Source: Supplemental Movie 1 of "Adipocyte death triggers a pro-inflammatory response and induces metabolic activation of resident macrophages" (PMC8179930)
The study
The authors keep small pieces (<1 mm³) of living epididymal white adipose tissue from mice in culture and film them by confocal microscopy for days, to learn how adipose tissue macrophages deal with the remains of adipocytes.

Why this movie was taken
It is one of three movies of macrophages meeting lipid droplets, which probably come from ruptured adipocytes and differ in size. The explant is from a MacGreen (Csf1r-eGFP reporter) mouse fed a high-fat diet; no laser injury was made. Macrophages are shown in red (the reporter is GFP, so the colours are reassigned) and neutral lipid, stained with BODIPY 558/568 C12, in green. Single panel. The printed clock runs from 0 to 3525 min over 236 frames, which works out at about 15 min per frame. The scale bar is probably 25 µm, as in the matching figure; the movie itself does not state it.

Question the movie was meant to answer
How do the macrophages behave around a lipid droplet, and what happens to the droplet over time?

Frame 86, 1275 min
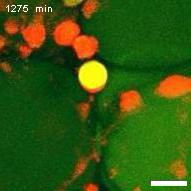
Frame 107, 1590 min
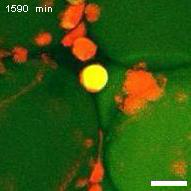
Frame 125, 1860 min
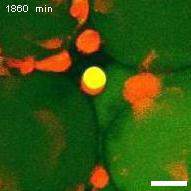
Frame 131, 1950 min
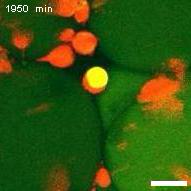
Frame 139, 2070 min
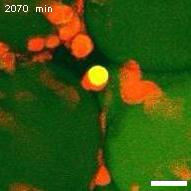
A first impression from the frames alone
Droplet diameter falls nearly linearly for about 39 h despite large changes in cell geometry. By my notes, width goes from about 20 µm near 1200 min to 14 µm at 2070 min, 9 µm at 2685-2820 min and 4 µm at 3525 min, close to 0.44 µm per hour with short pauses. Constant loss of radius means a constant flux per unit area, as expected for hydrolysis at the surface. The pace is similar with a thin rim, a thick crescent, a wedge or a cargo cell, and does not clearly speed up when a second macrophage joins near 2235-2310 min. Lipid access may therefore limit clearance more than the number of contacting cells or the visible contact area. This rests on one droplet in one plane.

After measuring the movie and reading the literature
Fat droplet shrinks steadily once macrophage takes it
In one movie, a 20-micrometre fat droplet in mouse fat tissue keeps its size for 17 hours, is then seized by a macrophage, and from about 3.5 hours later loses roughly 0.44 micrometres of diameter per hour until it is almost gone.

What is missing comes first: there is no z-stack, no inhibitor and only one clean droplet, so the cause of the shrinkage is untested.

Before any macrophage holds it, the lipid droplet is inert. Its diameter is 20.05 ± 0.13 µm for 15 h, although macrophages touch it in that time. Bleaching, drift and slow defocus therefore do not shrink the measured outline.

At about 17 h (frames 69-70) a macrophage seizes it and the droplet turns from green to yellow. Red at a fixed green level rises from about 25 to 75-95 all round and stays high to frame 180, with no step in other cells. I first took this as a thin sheet closing over the droplet. Simulation does not allow that: doubled red from the droplet itself fits as well, and better close to the edge, leaving only a faint outer halo unexplained. The step marks uptake or close contact, not its geometry.

About 3.5 h later, at 20.6-20.7 h, shrinkage begins. Diameter falls at 0.43-0.44 µm/h at three thresholds. A straight line in diameter explains 99.6% of the variance, against 97% for exponential decay, 94% for constant area loss and 82% for constant volume loss; the best exponent is 0.97, or 0.74-1.05 across analysis choices. The first reader's observation holds for this droplet. The rate still varies: 0.34 early, 0.49 in the middle, 0.38 late, with apparent regrowth from 10.5 to 11.05 µm at 40.5-41.5 h, probably focus or deformation. The last 4 h are too blurred to trust.

The interpretation is partly supported. Constant radial loss fits surface-limited digestion. There is no lasting speed-up when the second cell arrives. But the early rise in rate coincides with the growing crescent, and the two-hour comparison with coverage is too noisy to exclude contact dependence. If the droplet is already enclosed, as the authors define this class, crescent and wedge are not contact areas at all. Frames 146-178, where it bulges without a resolved rim, leave partial enclosure open.

Clean repeats: 0 of 3 other movies; one dimming Movie 2 fragment shrinks at about 0.48 µm/h.

The source shows this droplet in Fig. 1A and reports digestion within about 36 h, without a curve. Linear diameter loss is a standard law for interfacial lipolysis. What remains new is one measured curve for one droplet. Next: 3D tracking of many droplets of 10-25 µm, with and without acid-lipase inhibition.

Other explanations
1. Partly covered droplet, loss independent of contact and cell number (first reader). About 20%. For: frames 146-178 bulge from the cell with no resolved rim; no thick rim in profiles; no lasting change with second cell. Against: authors define the class as full engulfment; rate rises about 40% as the crescent grows.
2. Partly covered, contact-dependent loss with compensating changes. About 10%. For: that early rise. Against: no correlation over two-hour bins.
3. Leaving the focal plane as main cause. About 5%. For: jumps at frames 69-80, regrowth at 40.5-41.5 h. Against: flat baseline, edge width 1.2-1.6 µm until about frame 208, bright core until the last hours.
4. Constant volume loss (about 3%) or exponential decay (about 5%): fit worse.
5. Cause of the red step, a separate question: closed thin sheet, cell above or below the droplet, or more dye bleed-through. Not separable.
6. Leakage or transfer of lipid to other cells: not testable.

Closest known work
Nearest: PMC8179930 (source, opened): same droplet, shrinkage and duration; left as new: curve, slope, lag and model comparison for one droplet.
PMC10102029 (opened at passages): interfacial lipolysis; its Li-McClements equation, remaining fraction (1-kMt/(d0 rho0))^3, means diameter falls linearly. Same law; nanoemulsions and pancreatic enzyme, not cells.
PMC4015121 (opened at passages): oil droplets shrinking by microbial attack at the interface, a shrinking-core model; different system.
PMC12848297 (opened at passages): adipose explants, acid lipase secretion, Lalistat-2; no single-droplet rate in those passages.
PMC4878183 (opened at passages): extracellular digestion of dead adipocytes, foam cells; no single-droplet curve in those passages.
PMC9455861 (abstract opening only): macrophage handling of VLDL-sized particles; far smaller.

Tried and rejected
- Colour step as proof of a closed sheet: withdrawn; simulations with compressed colour fit doubled bleed-through as well or better near the edge.
- Global gain step: rejected, other red cells and adipocytes unchanged.
- Brighter droplet with fixed bleed: rejected.
- Bleaching or drift: rejected by the flat baseline.
- Threshold bias: slopes agree within 3%.
- Area, volume and exponential laws: fit worse.
- Lasting acceleration with the second cell: not seen.
- Integrated green as lipid amount: unusable, saturated.
- First Movie 2 segmentation merged fragments; redone track is confounded by dimming. Movie 3's bright droplet is cut by the frame edge.

